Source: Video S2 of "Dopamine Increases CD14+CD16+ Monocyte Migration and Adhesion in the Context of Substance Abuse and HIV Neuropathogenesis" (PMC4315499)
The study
The authors ask how dopamine affects the motility and adhesion of human CD14+CD16+ monocytes, as a model of what these cells may meet in the brains of HIV-infected drug users. Blood CD14+ monocytes from donors are cultured non-adherently with M-CSF for three days ("Day 3 monocytes"), which enriches for CD14+CD16+ cells. The cells filmed are not described as HIV-infected.

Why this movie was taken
It is the dopamine-treated dish of a live-imaging settling assay; a companion movie shows a dish with diluent only. Cells in suspension were placed in a 35 mm tissue culture dish, dopamine was added at once to 1 µM and mixed by pipetting, and the dish surface was imaged at 37°C. Single greyscale panel; no fluorescent marker is described. Brightness was raised equally in both movies. Stated timing is one image every 15 s for 1 h, but the file has 121 frames (30 min at 15 s), so the time span is uncertain. No clock or scale bar is visible.

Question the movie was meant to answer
How do the number, position and behaviour of monocytes at the dish surface change over time with dopamine present?

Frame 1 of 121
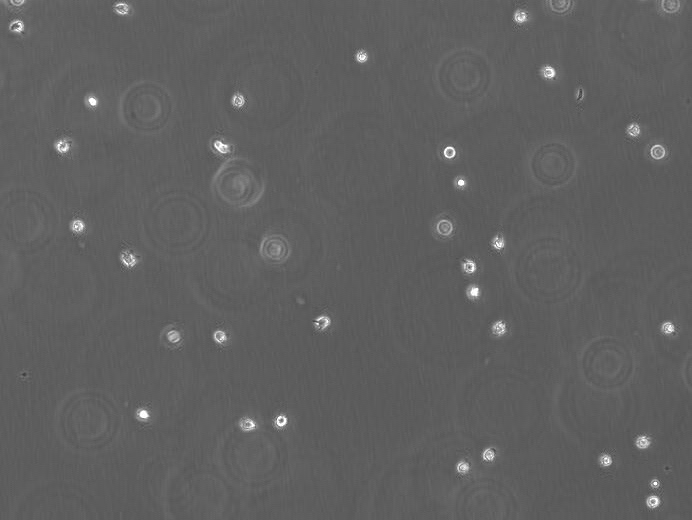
Human monocytes matured for three days in M-CSF, a culture enriched for the CD14+CD16+ subset, are sinking through medium onto plastic just after meeting 1 µM dopamine. In the body these cells patrol blood and enter tissues, including the brain: integrins grip a surface, actin pushes the membrane outward, and myosin pulls the rear along. Monocytes are known from other work to carry dopamine receptors, G-protein-coupled receptors that could tune both integrin grip and the cytoskeleton. The assay asks whether dopamine changes how cells arrive, hold on, spread or crawl. Gravity alone will raise the number at the surface, so only the diluent dish can separate settling from a drug effect.

At this moment settling is under way but incomplete. Roughly thirty cells lie sharp at or near the dish surface, scattered mostly singly, while others are still suspended at various heights above it, seen as broad, faint concentric rings because they are out of focus. Most landed cells are compact and rounded, as expected of cells kept non-adherent, with no broad flat lamella. A few have uneven outlines and one is elongated, perhaps early ruffling or polarisation, or two touching cells. A still frame cannot show whether any is firmly attached or moving.

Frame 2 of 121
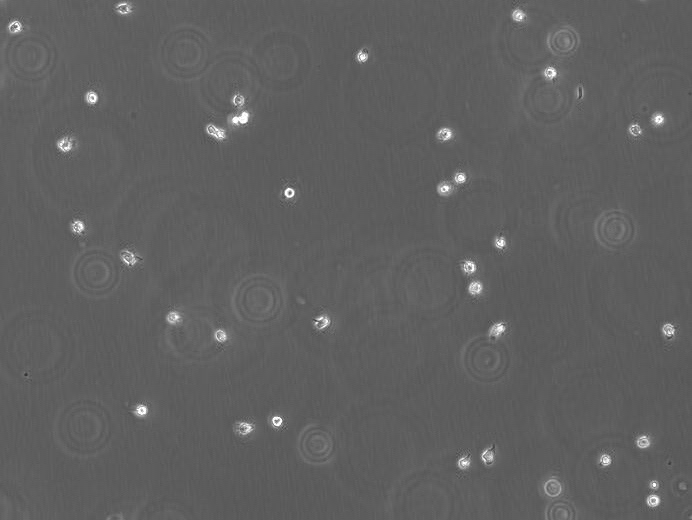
Monocytes are still being delivered to the plastic passively, and the first arrivals are beginning to change shape. Several cells that were defocused just above the surface are now sharp. The whole group of them was carried the same way, and the most defocused, presumably highest, travelled farthest. That pattern fits convection slowing toward the dish floor, not crawling. One large blurred object has probably come down as a small clump of two or three cells. Fresh rings show that more cells are following.

Most landed cells stay within a few micrometres or less of their earlier place, by eye, so they resist the drift, though early grip and simple resting in near-still fluid look alike. The two-lobed cell shifted noticeably with the drift, so it is probably not firmly held. A neighbouring pair has gained pointed projections and another cell has lengthened, probably through actin-driven protrusion after contact. Whether dopamine contributes cannot be told without the diluent dish.

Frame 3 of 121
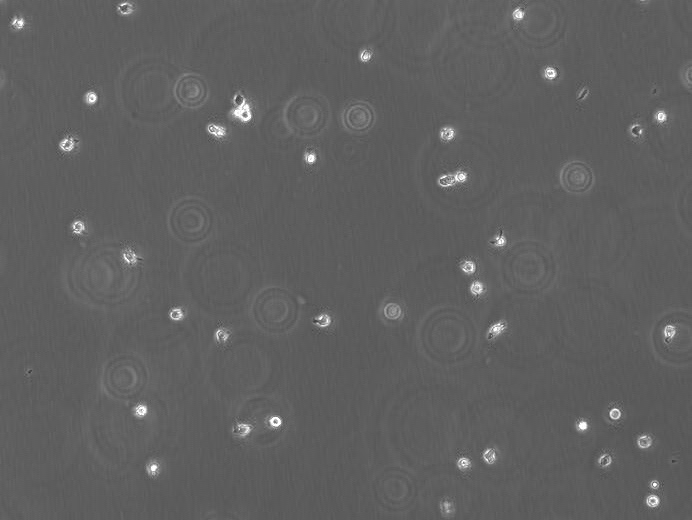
Settling continues while the landed monocytes now actively remodel. Suspended cells still travel together in one direction, those just above the plastic least and higher ones several times farther, which supports convection over crawling. At least one nearly landed cell has slowed into focus after being carried along, and a few other cells are newly sharp.

Drift also brings cells into contact. A bright pair has moved against a single neighbour to form a small cluster, and two adjacent cells now touch, one lengthening as it does so. Whether they adhere to each other is not yet shown.

The two cells that had pointed projections are rounder again, so those extensions were transient, while another cell has put out a long, thin one. Such cycles probably reflect actin pushing the membrane out and retraction wherever integrins fail to anchor it. A few landed cells look darker with less halo, perhaps flattening as grip begins.

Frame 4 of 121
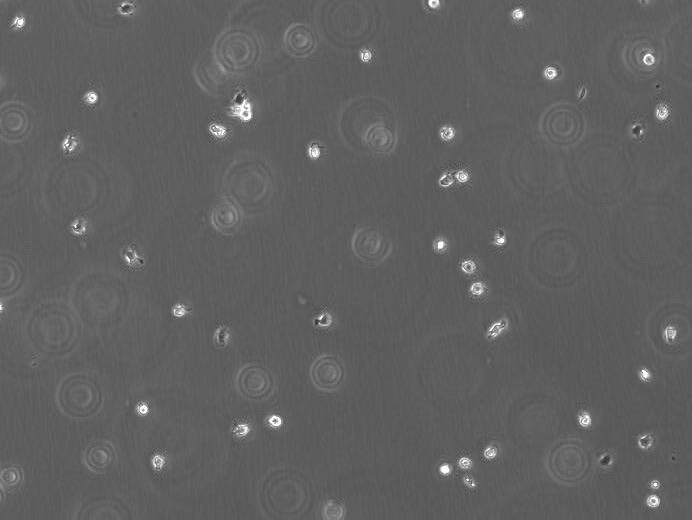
The plastic keeps gaining monocytes, and convection still decides where they land. Four cells that were defocused a frame ago can be matched to cells now sharp or nearly so, all carried in the same direction, with the more defocused ones displaced about two to three times farther. Each appears to slow as it nears the surface, so this is delivery and not migration.

Landed cells differ in how well they hold. Many have not moved, while several compact ones crept slightly along the drift, as expected of cells resting with little grip. One of these has just put out thin projections, perhaps probing for a hold.

The small cluster has stayed together and bears fine spikes along one side, so its cells may be sticking to each other. The long thin extension seen earlier has shortened into a rounded lobe, again a protrusion that did not last. Several cells look darker with less halo, which suggests that flattening is continuing, but they remain small and none is clearly crawling.

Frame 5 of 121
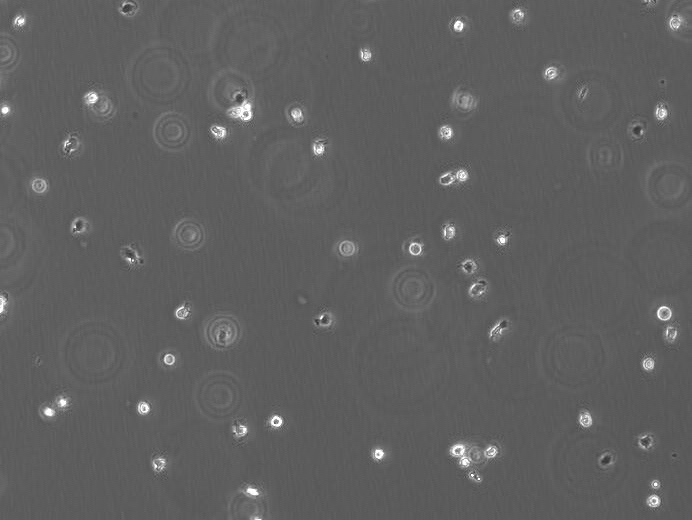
Convection and sedimentation are still feeding monocytes onto the plastic, and this interval brings a sizeable wave. At least five strongly defocused cells can be matched to sharp or nearly sharp ones, all carried along the earlier drift direction by many cell diameters, so their arrival owes nothing to crawling. Fainter rings show that settling is not finished.

Grip now separates the landed cells more clearly. Darker, irregular cells have stayed in place, and some look less bright with wider or longer outlines, probably flattening as integrin contacts form. Several bright, compact ones slid about a body width or more along the drift, farther than the earlier creep, so they were resting rather than anchored. One slider came up against a resting cell of a loose group, while another cell, still defocused, hung over the same group; flow can thus bring cells together before any cell-cell adhesion need act. The earlier small cluster remains together. No cell is clearly crawling, and a dopamine effect cannot be separated here.

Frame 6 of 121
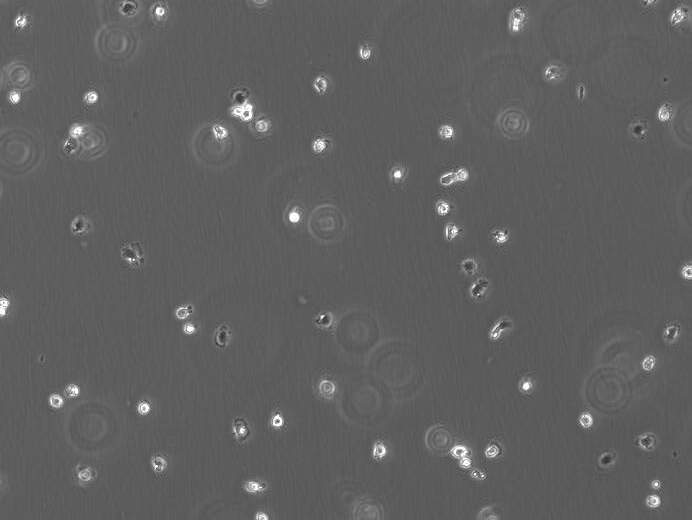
Convection still carries the monocytes, and this interval separates touching the floor from holding it. Two bright, compact cells that looked nearly landed were swept several body widths along the drift, whereas defocused cells farther up went two to four times farther, and several ended sharp. Irregular, darker cells kept their places, which fits early integrin anchorage. One close pair slid together by about a body width, probably still just resting.

Flow also makes and breaks proximity. The suspended cell that hung over the loose group was swept on and came into focus farther downstream, while the landed members stayed, so lying above a group is not joining it. Elsewhere, two arriving cells now abut landed ones, and the small tight cluster persists.

Among settled cells, one near the mid-field has become angular with a point, and another low in the field has lengthened with a projection, probably actin-driven. These cells reshape in place, with no clear crawling yet.

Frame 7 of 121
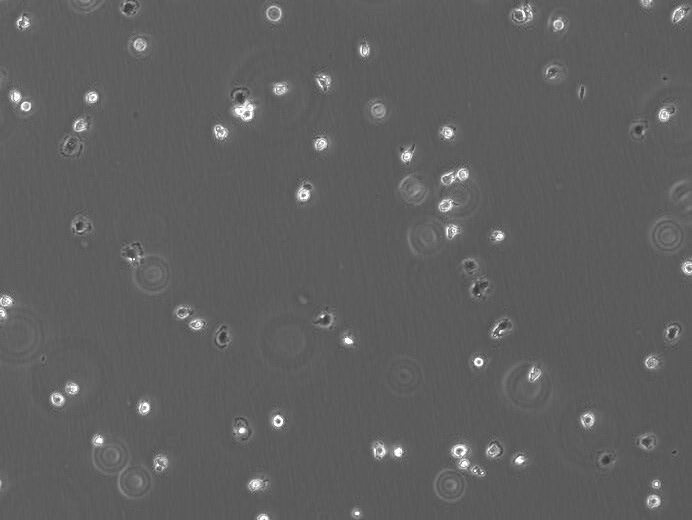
Landing now leads quickly into protrusion. Two bright, compact monocytes near mid-field, still haloed a frame ago, came to rest slightly farther along the drift and already carry extensions: one has two dark spikes, the other a broad dark lobe. Actin-driven membrane advance probably starts within about one interval of contact, although a touching second cell could explain the lobe. Both extensions lie on the downstream side, but two cases are too few to say that flow orients them.

Convection keeps delivering cells: several defocused ones can be matched to sharp or nearly sharp cells farther downstream, again with higher cells travelling farthest.

Settled cells remodel in place. The elongated member of a touching pair has shortened, leaving only a narrow junction, and the cell beside them has put out a thin process. A dark and a bright cell toward one edge have parted as the bright one slid with the drift, so their contact was weak. The tight cluster persists, and no cell is clearly crawling.

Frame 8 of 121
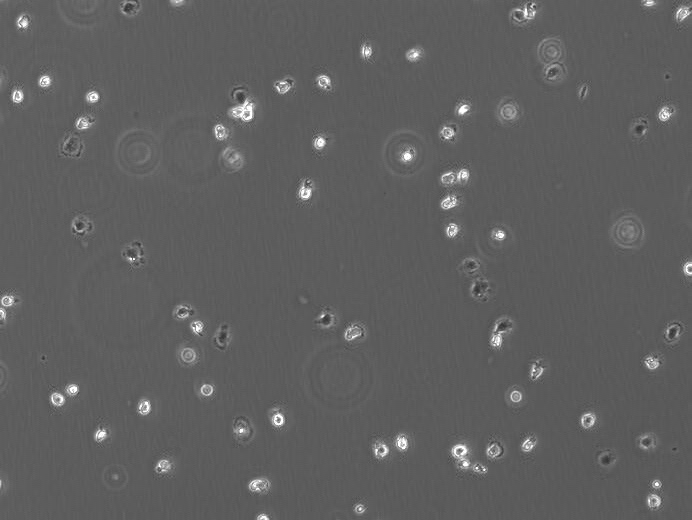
Drift now presses weakly held monocytes against anchored ones. A compact, haloed cell below the dark elongated cell was carried about two body widths downstream and now abuts its near end, while the elongated cell barely moved. It therefore probably holds the plastic well enough to catch a neighbour, but a lasting cell-cell bond is not shown. The opposite happened at one edge, where a touching or nearly touching pair separated because one cell was swept on and the other stayed.

Convection continues to supply cells: several defocused ones are now sharp or nearly so downstream.

Of the two early responders, the spiked cell has rounded up, though an overlying suspended cell partly obscures it, and the other keeps a smaller lobe. Rapid protrusion thus did not mean lasting grip. Near mid-field, a bright compact cell has moved slightly along the drift and become broader and less bright, probably as it begins to flatten. Another cell lengthened along the drift while sliding about a body width, so its polarised shape is not evidence of crawling.

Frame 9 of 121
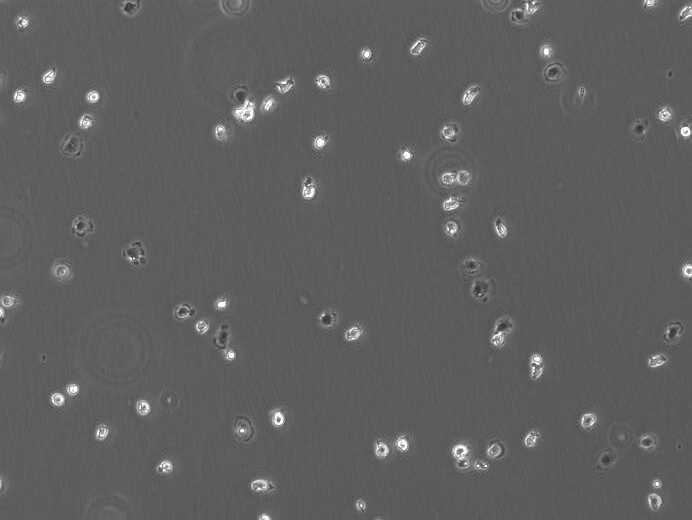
Convection is now landing monocytes beside anchored ones, and some newly landed or loosely held cells polarise. At least five defocused cells can be traced along one shared direction to sharp positions downstream. Two of them came to rest against landed neighbours: one at the lower end of a dark elongated cell left of centre, the other end-on to a cell right of centre. A third, probably a doublet, stopped just short of the tight cluster. Whether these contacts stick is not yet shown. The pair formed by drift last interval persists, slightly favouring adhesion, though a cell simply trapped against its neighbour would look the same.

Several compact cells lengthened, probably through actin-driven protrusion. Some did so along the drift while sliding, so flow still accounts for their movement, but one lengthened across it, so flow alone does not set the axis.

Other cells lost their projections and rounded up. The broad, dark cells held their places, consistent with firmer integrin grip; none clearly crawled.

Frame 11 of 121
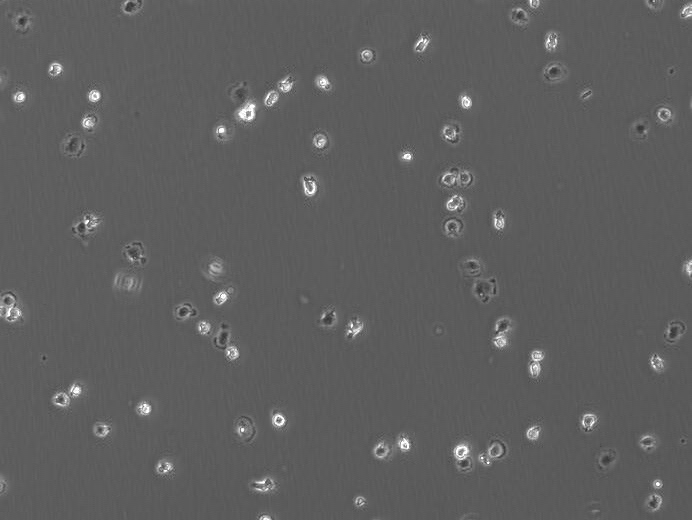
Spreading is now clear in individual monocytes, while convection still delivers others. The cell in the upper left corner was compact and haloed; it stayed in place and became broad and dark within two intervals, as expected if integrins anchor an actin-driven lamella. Several others near the top and in the upper mid-field have dimmed and gained a wider rim. Without the diluent dish, dopamine's part in this spreading remains unknown.

One drifting cell descended onto a spread monocyte left of mid-field and now lies ragged against its downstream side. That cell probably caught it by membrane contact, though simple obstruction is possible. A group at the left edge has also gained a cell. The contacts formed last time beside the dark elongated cell and right of centre persist, modestly favouring adhesion, but a pair at the top edge has separated.

An elongated cell right of centre shortened toward its upstream end, against the drift, so its own contraction is likely. None clearly crawls.

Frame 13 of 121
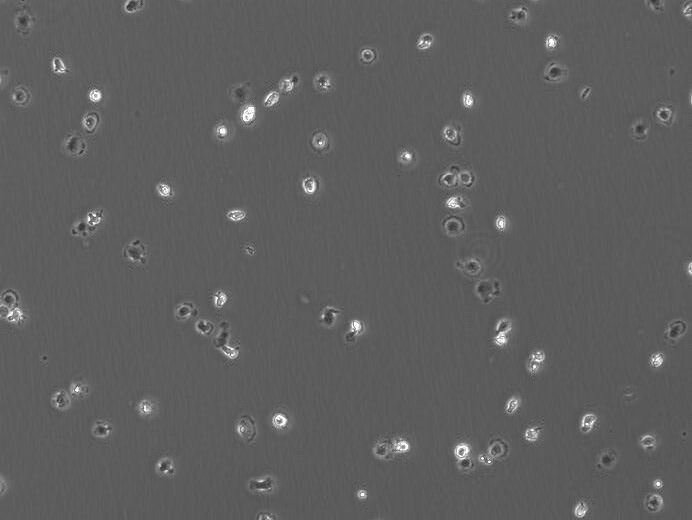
Spreading is now common among the monocytes already down, and delivery continues. A compact, haloed cell near the upper left edge stayed put and became broad and dark, and its neighbours to the right and several cells in the upper mid-field also widened or dimmed. Integrin-anchored, actin-driven lamellae are the likely cause. The elongated cell near the bottom edge widened at both ends, probably two competing protrusions.

Two defocused cells left of mid-field show landing step by step: each was swept several body widths into focus, then moved only about a body width or less as it polarised. Slower near-wall flow and first grip could both explain this braking.

Touch does not guarantee capture. One arrival met a spread cell in the lower right cluster, then was carried on. The ragged cell caught left of mid-field stayed, strengthening the case for adhesion there. Near the bottom, a bright cell shifted slightly upstream against its widening neighbour, so active pulling is possible; sustained crawling is still not shown.

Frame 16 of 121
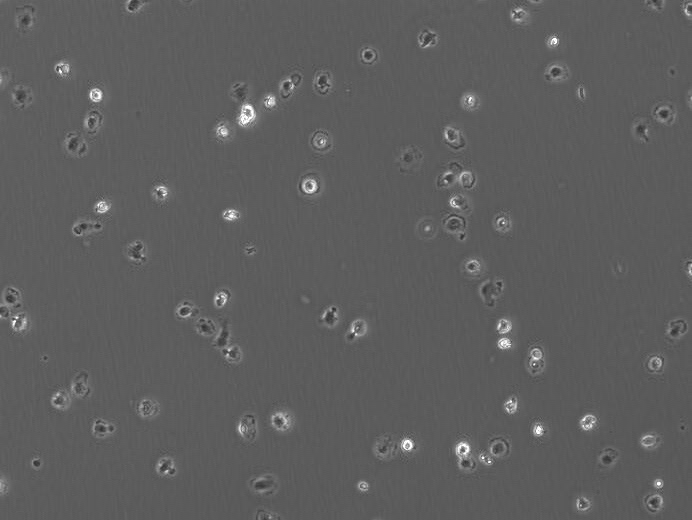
Spreading now outpaces arrival: few defocused monocytes pass through, still along the same drift. The bright, compact cell in the upper mid-field, right of centre, stayed put and flattened into a broad, thin disc within about two intervals, and another near the top became dark and angular. Several others dimmed inside a wider rim. Integrin contacts probably let actin push the membrane outward all round, before any front-rear axis sets in. The elongated cell near the bottom fits this: its two widened ends have merged into one oval sheet.

Contacts are loosening. The ragged cell left of mid-field has left the spread cell that held it and moved downstream, so my case for adhesion there was too strong. Two pairs toward the lower right have also parted, the haloed partner of one rounding up while its neighbour spread. Plastic therefore seems to hold these cells better than they hold each other. No sustained crawling is visible.

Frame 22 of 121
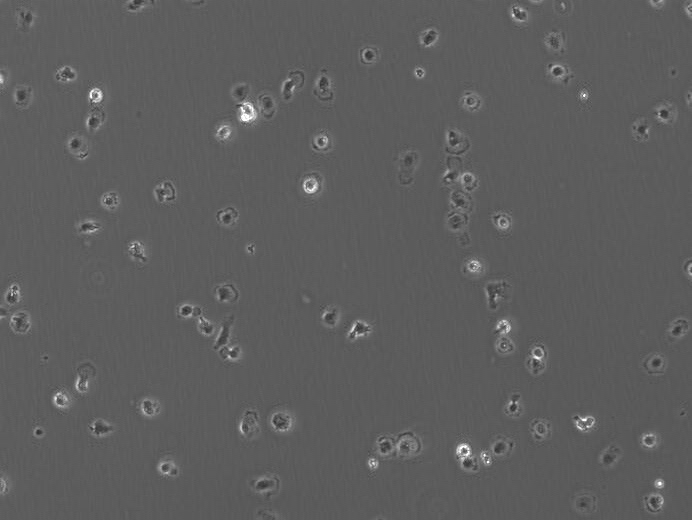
Spreading has now become the dominant behaviour, and some monocytes are taking on a front and rear. Many bright, compact cells have become broad and dark in place. One near the bottom edge did so within about one interval, while another in the left mid-field dimmed first, then pushed out a ragged rim over several intervals, so the lag before spreading differs between cells. Integrin contact probably releases actin-driven lamellae that draw the rounded body down.

Asymmetry follows: some spread cells carry a crescent-shaped lamella on one side, and the broad disc right of centre has stretched into an elongated sheet, extending against the drift. Flow alone does not explain that. These cells still hardly travel, so this is polarisation without sustained crawling.

Late arrivals are few. One small suspended cell was carried about four cell widths, then progressively less, and settled near the top, strengthening the case for near-wall braking. Dopamine's contribution still needs the diluent dish.

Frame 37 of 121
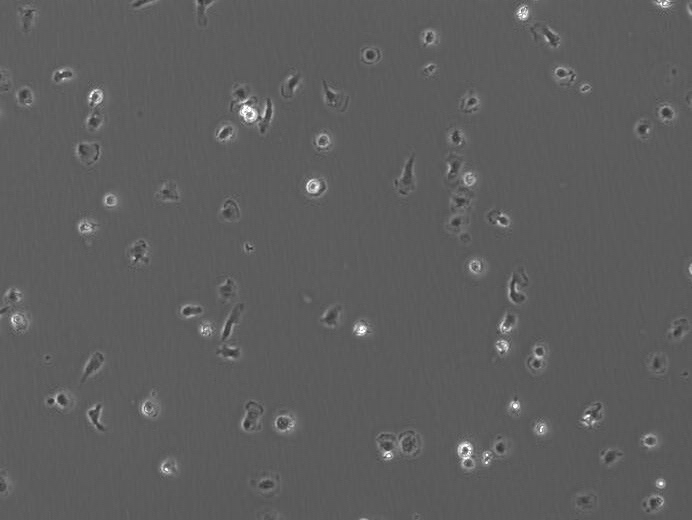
Some monocytes have begun to crawl, the first sustained migration here. A spread cell in the right mid-field stretched out, then curled into a crescent, advancing steadily across the drift by about one body width. Others have broad fronts and narrow tails: one in the upper mid-field and the former disc right of centre point against the drift, while one in the lower left points roughly with it. These differing directions favour self-driven polarity over flow. Actin probably extends each front while myosin pulls in a rear still held by integrins, leaving the tail.

Spreading is also reversible. Two spread cells in the lower right and a spiky one below centre shrank into compact, haloed bodies over several frames, probably as contraction outpaced adhesion. The cell just below the crawler rounded up, then re-elongated, so rounding need not be final.

Arrivals have nearly stopped. A small cell in the lower left gradually reached a neighbour, by crawling or drift. Without the diluent dish, none of this can be credited to dopamine.

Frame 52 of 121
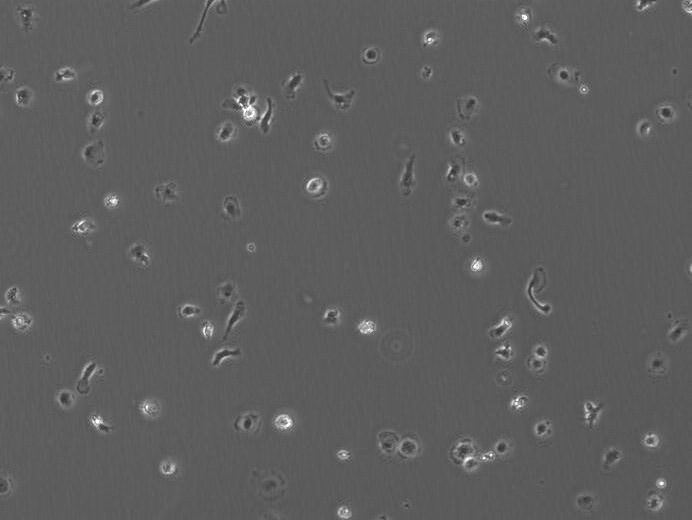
Crawling continues, but the monocytes keep switching between extension and contraction, so few travel far. The crawler in the right mid-field advanced more than another body width while stretching into a long, curved form, because one end moved faster than the other. The polarised cell in the lower left spread a broad lobe from what had been its narrow tail, probably by restarting actin protrusion there, so its polarity is not fixed. At the top edge another cell drew out a long process against the early drift.

Residual flow has meanwhile swung round, its sideways component now opposite to the early drift. The small cell beside its neighbour in the lower left, and a small bright one beside a spread pair near the bottom, both left on nearly parallel courses at about a third of a body width per frame, as did tiny particles. This is carriage by flow, and neither contact lasted.

Grip varies too. A bright cell in the lower right cluster flattened into a broad disc within a few frames, and one just right of centre opened a partial lamella and lost it. Few defocused cells still arrive.

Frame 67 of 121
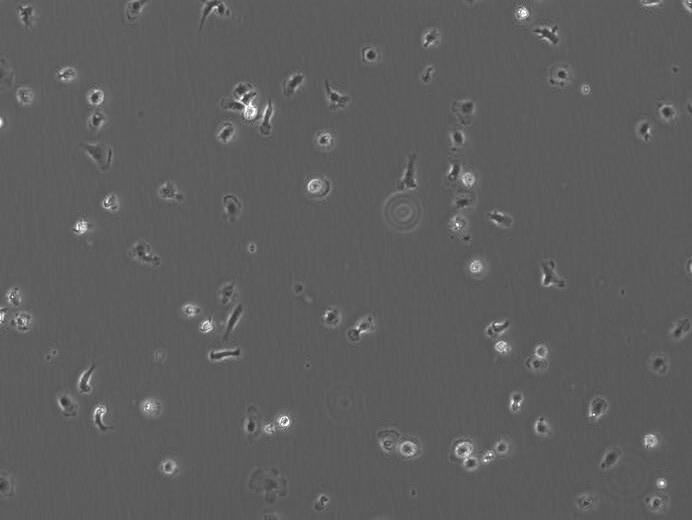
Contraction is now undoing many of the monocytes' long extensions while a few other cells begin spreading, so the population keeps remodelling with little net travel. The crawler in the right mid-field pulled in its lower end and became a short body with several points, probably as myosin pulled and integrin grip there failed. The long process at the top edge also shortened, and two spiky or angular cells in the lower right became compact.

Below centre, a bright compact cell put out brief spikes, then darkened and extended a lobe, suggesting probing before a firmer hold. In the upper left, a ragged spread cell became a broad wedge with little displacement.

The small bright body that left the spread pair near the bottom kept moving steadily and now abuts a rounded neighbour. Another small round body entering at the bottom edge ran a nearly parallel course before stopping, so residual flow, not crawling, accounts for this travel. Its width is only about two thirds that of a settled monocyte, so it may be a smaller cell or a fragment. Two defocused cells show that late arrivals continue at a trickle.

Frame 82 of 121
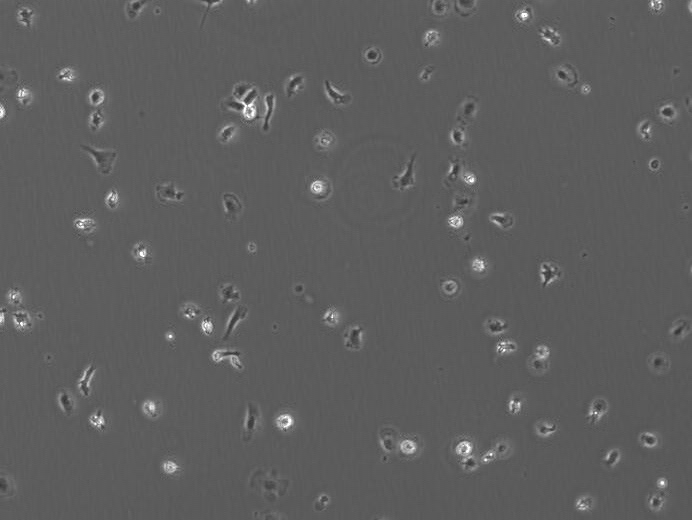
Contraction now outweighs respreading among the settled monocytes, which remodel with little travel. A curved cell in the lower left collapsed into a compact, spiky body while the long polarised cell above it kept its shape; the former crawler drew in further, and two ragged cells, left and right of centre, became bright and rounded. The opposite change is rarer: a two-lobed cell just below centre filled out into a broad sheet, and a compact one in the lower right darkened as it flattened. Probably actomyosin pull and integrin turnover shift the balance cell by cell.

Residual flow carried the small body near the bottom around its rounded neighbour and on to a bar-shaped cell. Its speed matched other drifting bodies, so the turn probably reflects deflection by settled cells, not steering; the neighbour's contact did not hold it.

Late arrivals continue. One suspended cell swept in along the flow, passed over a lower-right pair, landed right of centre within two frames and became a dimmer ring, perhaps starting to flatten. Dopamine's contribution remains unresolved.

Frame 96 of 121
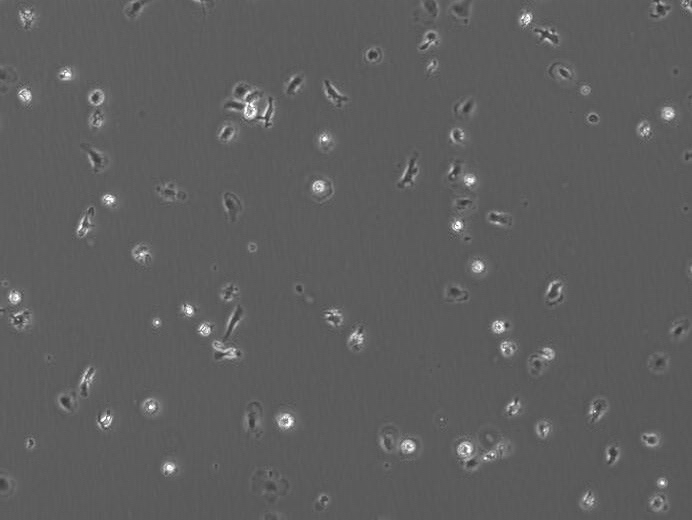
Some monocytes now repolarise or crawl on the plastic, while small round bodies are still carried by residual flow. The horizontally stretched cell at left, just above mid-field, pulled into a rounded body, became spiky, then elongated almost perpendicular to its old axis without leaving its place. Contraction probably erased one actin front before another formed. The former crawler in the right mid-field did the same and then travelled: it rounded up completely, re-elongated and crept down the field by about a body width. The same cell thus paused and restarted on a new course, opposed to the residual flow, which favours self-driven crawling.

Three small, rounded bodies, by contrast, moved up and to the left on nearly parallel paths: one in the upper right, one entering near the lower left and, later and less far, a bright one in the lower left. Tiny particles took the same course, so flow carries them.

The dim ring right of centre became a dark, flattened cell, supporting grip there. The broad sheet below centre narrowed and brightened, so spreading remains reversible. Dopamine's effect still requires the diluent comparison.

